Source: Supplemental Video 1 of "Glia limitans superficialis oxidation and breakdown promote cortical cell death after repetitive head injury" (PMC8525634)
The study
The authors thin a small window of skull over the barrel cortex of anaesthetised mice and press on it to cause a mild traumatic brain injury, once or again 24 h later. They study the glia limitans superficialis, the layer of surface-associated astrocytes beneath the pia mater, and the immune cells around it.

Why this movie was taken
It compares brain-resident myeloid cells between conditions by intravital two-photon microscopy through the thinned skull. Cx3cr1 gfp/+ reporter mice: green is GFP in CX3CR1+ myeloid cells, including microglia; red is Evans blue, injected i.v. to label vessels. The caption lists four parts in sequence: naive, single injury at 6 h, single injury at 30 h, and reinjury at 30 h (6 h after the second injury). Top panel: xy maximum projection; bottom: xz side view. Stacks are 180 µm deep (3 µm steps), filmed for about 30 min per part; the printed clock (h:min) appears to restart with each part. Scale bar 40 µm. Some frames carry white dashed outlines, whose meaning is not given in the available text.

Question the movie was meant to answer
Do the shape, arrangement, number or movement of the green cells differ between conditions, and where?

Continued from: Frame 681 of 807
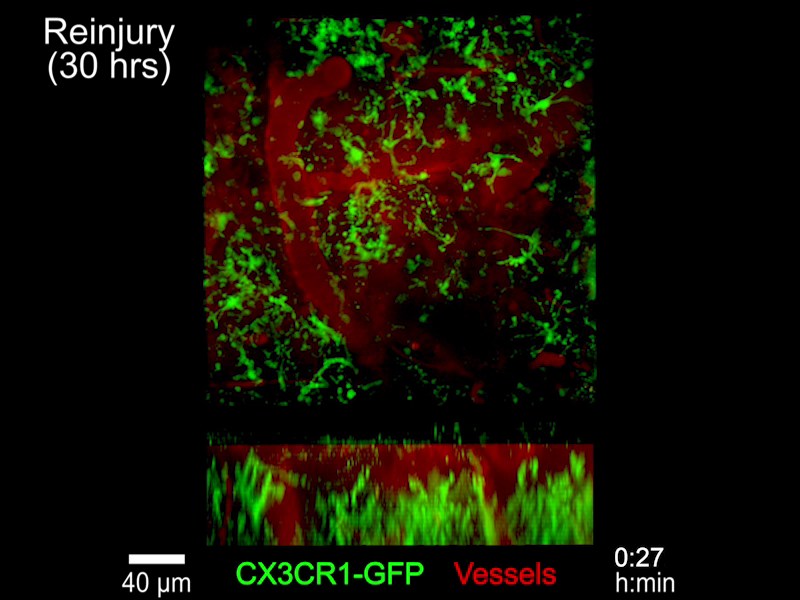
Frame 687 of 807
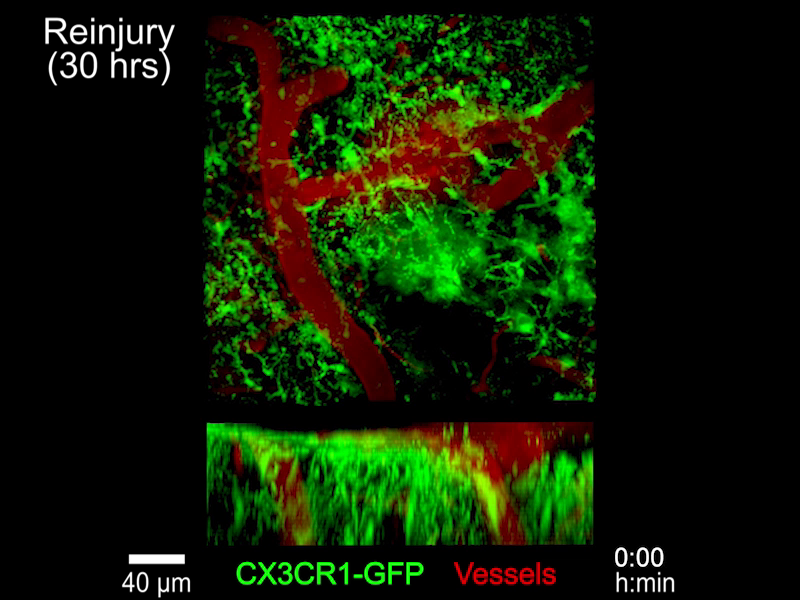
The myeloid cells have not regrown their dense surface layer: the clock returns to 0:00 with the same vessels and GFP-poor zone, so the reinjury recording is almost certainly replaying.

Setting this start beside 0:27 makes the change over that half hour stark. A nearly continuous GFP layer covers much of the cortical surface at the start, but only ragged cell tops remain beneath Evans blue at the end. Sinking alone should have carried that layer down largely intact. Followed at the same tissue depth, the surface below the central field instead loses more than half of its GFP, while deeper cells in the neighbouring sector keep almost all of theirs. Death or fragmentation of surface cells could do this, as could withdrawal of their sheets or dye above dimming the GFP beneath it. The cells bordering the empty zone stay roughly in place, which argues against mass migration.

Evans blue goes from sharply confined in the veins to a diffuse haze as those vessels lose contrast. Leakage would do this, although the haze's perfectly flat upper edge looks like a processing limit, so its thickness is unreliable.

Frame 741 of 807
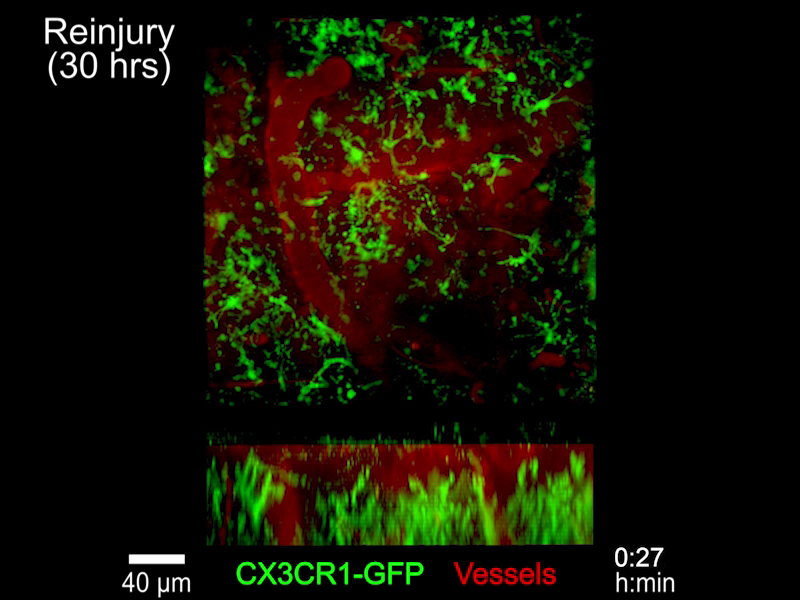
The reinjured myeloid cells are the same ones replayed to 0:27, but the order of events separates two processes. From 0:00 to 0:15 the broad GFP patch and the dense surface layer dim at every step, with no single jump, while the tissue sinks. The layer moves down but stays inside the imaged volume, so sinking explains the vessels that drop out from below better than it explains the lost surface GFP. Minutes are not too fast for cell damage, since soluble GFP can leave a ruptured cell quickly, though withdrawal of thin sheets would look similar.

From 0:09 to 0:27, Evans blue haze spreads beside the vein and into the margins of the GFP-poor zone, leaving only its core dark. Followed at the same tissue depth, dye beneath the patch roughly triples over the recording while the sectors on either side stay level, and it goes on rising after 0:21, when sinking has nearly stopped. This favours local leakage from injured vessels over a general depth effect, although meningeal dye glowing through from above remains possible.

The star-shaped microglia-like cell and its long-processed neighbour stay anchored throughout. No cells visibly enter the empty zone, so no repopulation is evident during this window.

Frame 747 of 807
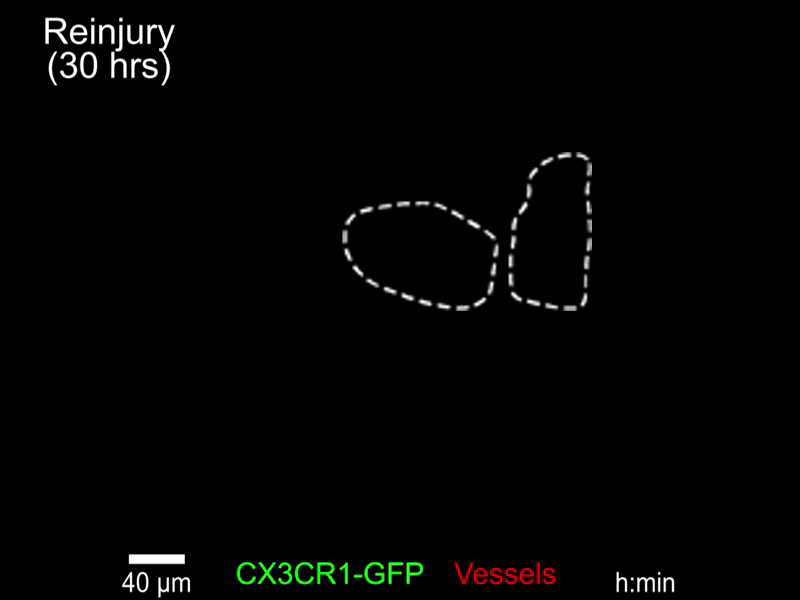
The reinjured myeloid cells show no further change before the recording ends at 0:27. Their last visible state is patchy: a beaded cluster beside the vein, a few anchored star-shaped cells, a dark GFP-poor core and diffuse Evans blue haze. The blank frame with two outlines is an annotation, so it does not mean the cells have vanished.

Placed over the 0:27 view, neither outline traces the darkest GFP-poor area. One encloses the beaded cluster with the sparse tissue beyond it, and only its lower edge reaches the dark core. The other takes in the long-processed cell and thinly populated tissue at the margin. They could mark where the microglial network has broken into fragments or lost cells, which would make the damage wider than the empty zone I have stressed. They may instead fit the 0:00 view, where the hazy patch was present, so their meaning should be judged against GFP at that time.

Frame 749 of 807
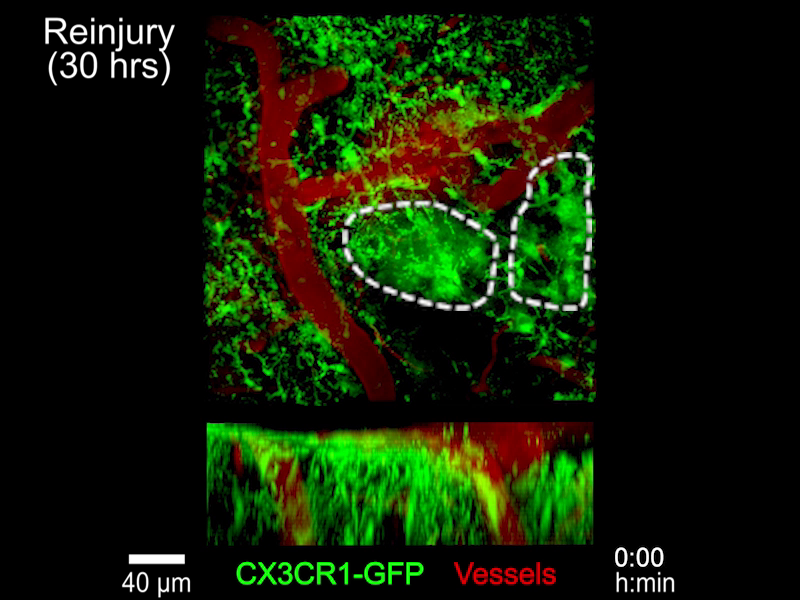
The reinjured myeloid cells are back at 0:00 in a replay, so this is no new response, but the outlines now have a clear target. They enclose the two areas of broad, confluent GFP rather than the GFP-poor zone, so they do not mark tissue already fragmented or empty at this time.

In the larger area, roughly 90 by 60 µm, GFP spreads as a veil between fine processes with brighter cores. In the other, thick processes and GFP patches surround dark, cell-sized spaces. Beaded or short-branched cells elsewhere lack this spread. Microglia flattening into jellyfish-like sheets over dying astrocytes, driven by fresh ATP, would give this pattern, and the dark spaces could be honeycombs around stressed ones. That would mean cells injured once can still mount the early surface response.

The veil's brightest GFP also matches the superficial part of the side view, as sheets at the glia limitans should. Its fading over the first 15 minutes of the recording, already seen, means that such sheets would be short-lived, or that their cells are failing. The empty zone lies just outside, so the response is patchy.

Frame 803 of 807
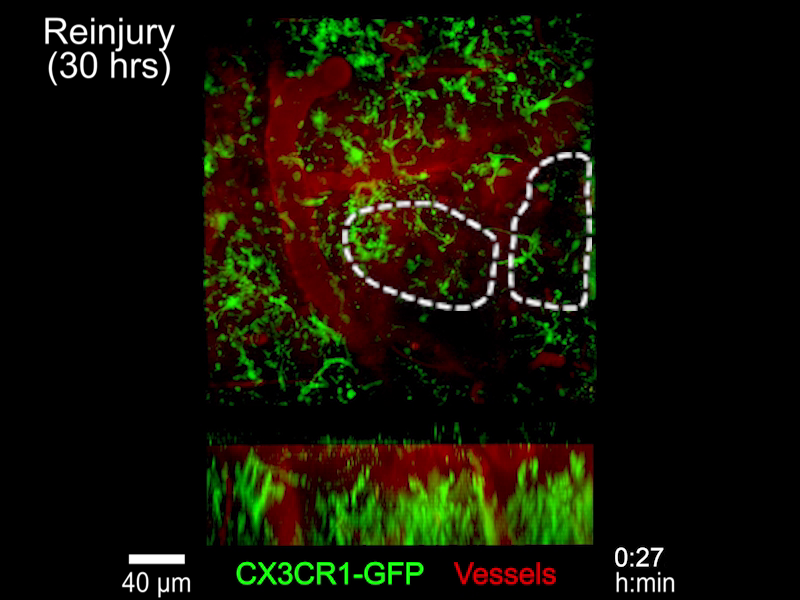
The outlined myeloid areas lose GFP in two phases. From 0:00 to 0:15 both veils fade together and steadily, the larger area losing about two thirds of its signal and the smaller about four fifths, against about a third across the rest of the field. The thin vessel bordering them is replaced by a different branch by 0:06, so depth shift does change what is seen at the bottom of the volume. It does not carry out the veils, which lie near the surface and sink further in, so much of their loss is probably real. Sheets withdrawing would fit; so would microglia dying and releasing their GFP, and no death marker decides between them.

From 0:15 to 0:27 the change is slower and local. In the larger area, fine fragments thin out while the beaded cluster beside the vein persists; in the other, the long-processed cell holds on. Evans blue haze meanwhile creeps across the larger area, reaching the smaller one only at 0:27, as dye leaking from injured surface vessels would.

The movie therefore suggests that reinjury leaves a patchy, fragmented myeloid network whose surface sheets do not last, and possibly a leakier surface, without visible arrival of GFP-positive cells to refill it. Whether the glia limitans itself has failed needs an astrocyte marker.

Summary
Microglia and surface macrophages guard the cortex beneath the pia. After compression injury, ATP from damaged cells is known to draw microglial processes toward the glia limitans, where they wrap or cover stressed astrocytes.

In the naive field, finely branched, anchored microglia fill the depth evenly below a thin layer of meningeal cells. Six hours after one injury, CX3CR1-GFP cells are uneven and reactive, with a dense surface band. From 0:00 to 0:56, cell bodies mostly stay anchored while processes remodel: one loop of about 20 µm closes from about 0:24 as a neighbouring ring thins, and a flattened sheet appears by 0:32.

At 30 h, short-branched and rounded cells crowd the vein. Most reshape in place, but one cell crosses the vein's bend, about 33 µm between 0:08 and 0:22, and touches a second cell at 0:24; two bodies lie apart by 0:28.

After reinjury, small beaded bodies, two confluent GFP areas and a GFP-poor zone coexist at 0:00. Both confluent areas fade steadily, losing most of their GFP by 0:15, under rising Evans blue haze. The tissue sinks too, but these areas are superficial and should stay in view. No GFP-positive cells refill the empty zone.

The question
The movie answers partly. Shape and arrangement differ between fields: fine, even branching in naive tissue (frames 39 and 97); loops, sheets and a surface band at 6 h (197 and 353); crowded short-branched and rounded cells around the vein at 30 h (413 and 575); and a patchy, beaded network with transient veils after reinjury (687). The outlined areas lose about 75 to 80% of their GFP by 0:27 (749 against 803), against roughly 40% elsewhere. Withdrawal and death are not distinguished. Number cannot be compared reliably across different fields and depths. Movement is mostly process remodelling, with a few mobile cells on the vein at 30 h and no mass migration. Cells with little CX3CR1 would be missed: companion movies of the same study show dense LysM-GFP cells after reinjury. The GFP-poor zone is weak evidence of loss, because the naive field has an equally empty patch crossed by capillaries.

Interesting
First, after reinjury the surface GFP fades while Evans blue roughly triples at the same depth below it, but not in the sectors on either side. Failing surface cells over leaking vessels would link the two, although meningeal dye glowing through from above could contribute. Confidence is moderate. A death dye, an astrocyte reporter and fixed-depth imaging would test this.

Second, the crawling cell at 30 h averages about 2 µm/min (frames 439 to 481), slower than patrolling monocytes in other venules (about 9 to 17 µm/min, PMC5742122). The movement is certain; its identity and its side of the vein wall are not. CCR2 and CD206 labels with finer depth sampling would decide.

Third, dark-centred cells at 30 h persist through the recording (frames 413 and 575), and a cell at the vein edge shows a ring-tipped arm by 0:26. They could be phagocytes holding or taking in material, or processes wrapped around living cells. Persistence is fairly certain, engulfment is not. Labelling astrocytes and dead cells, with a lysosomal marker, would distinguish these.

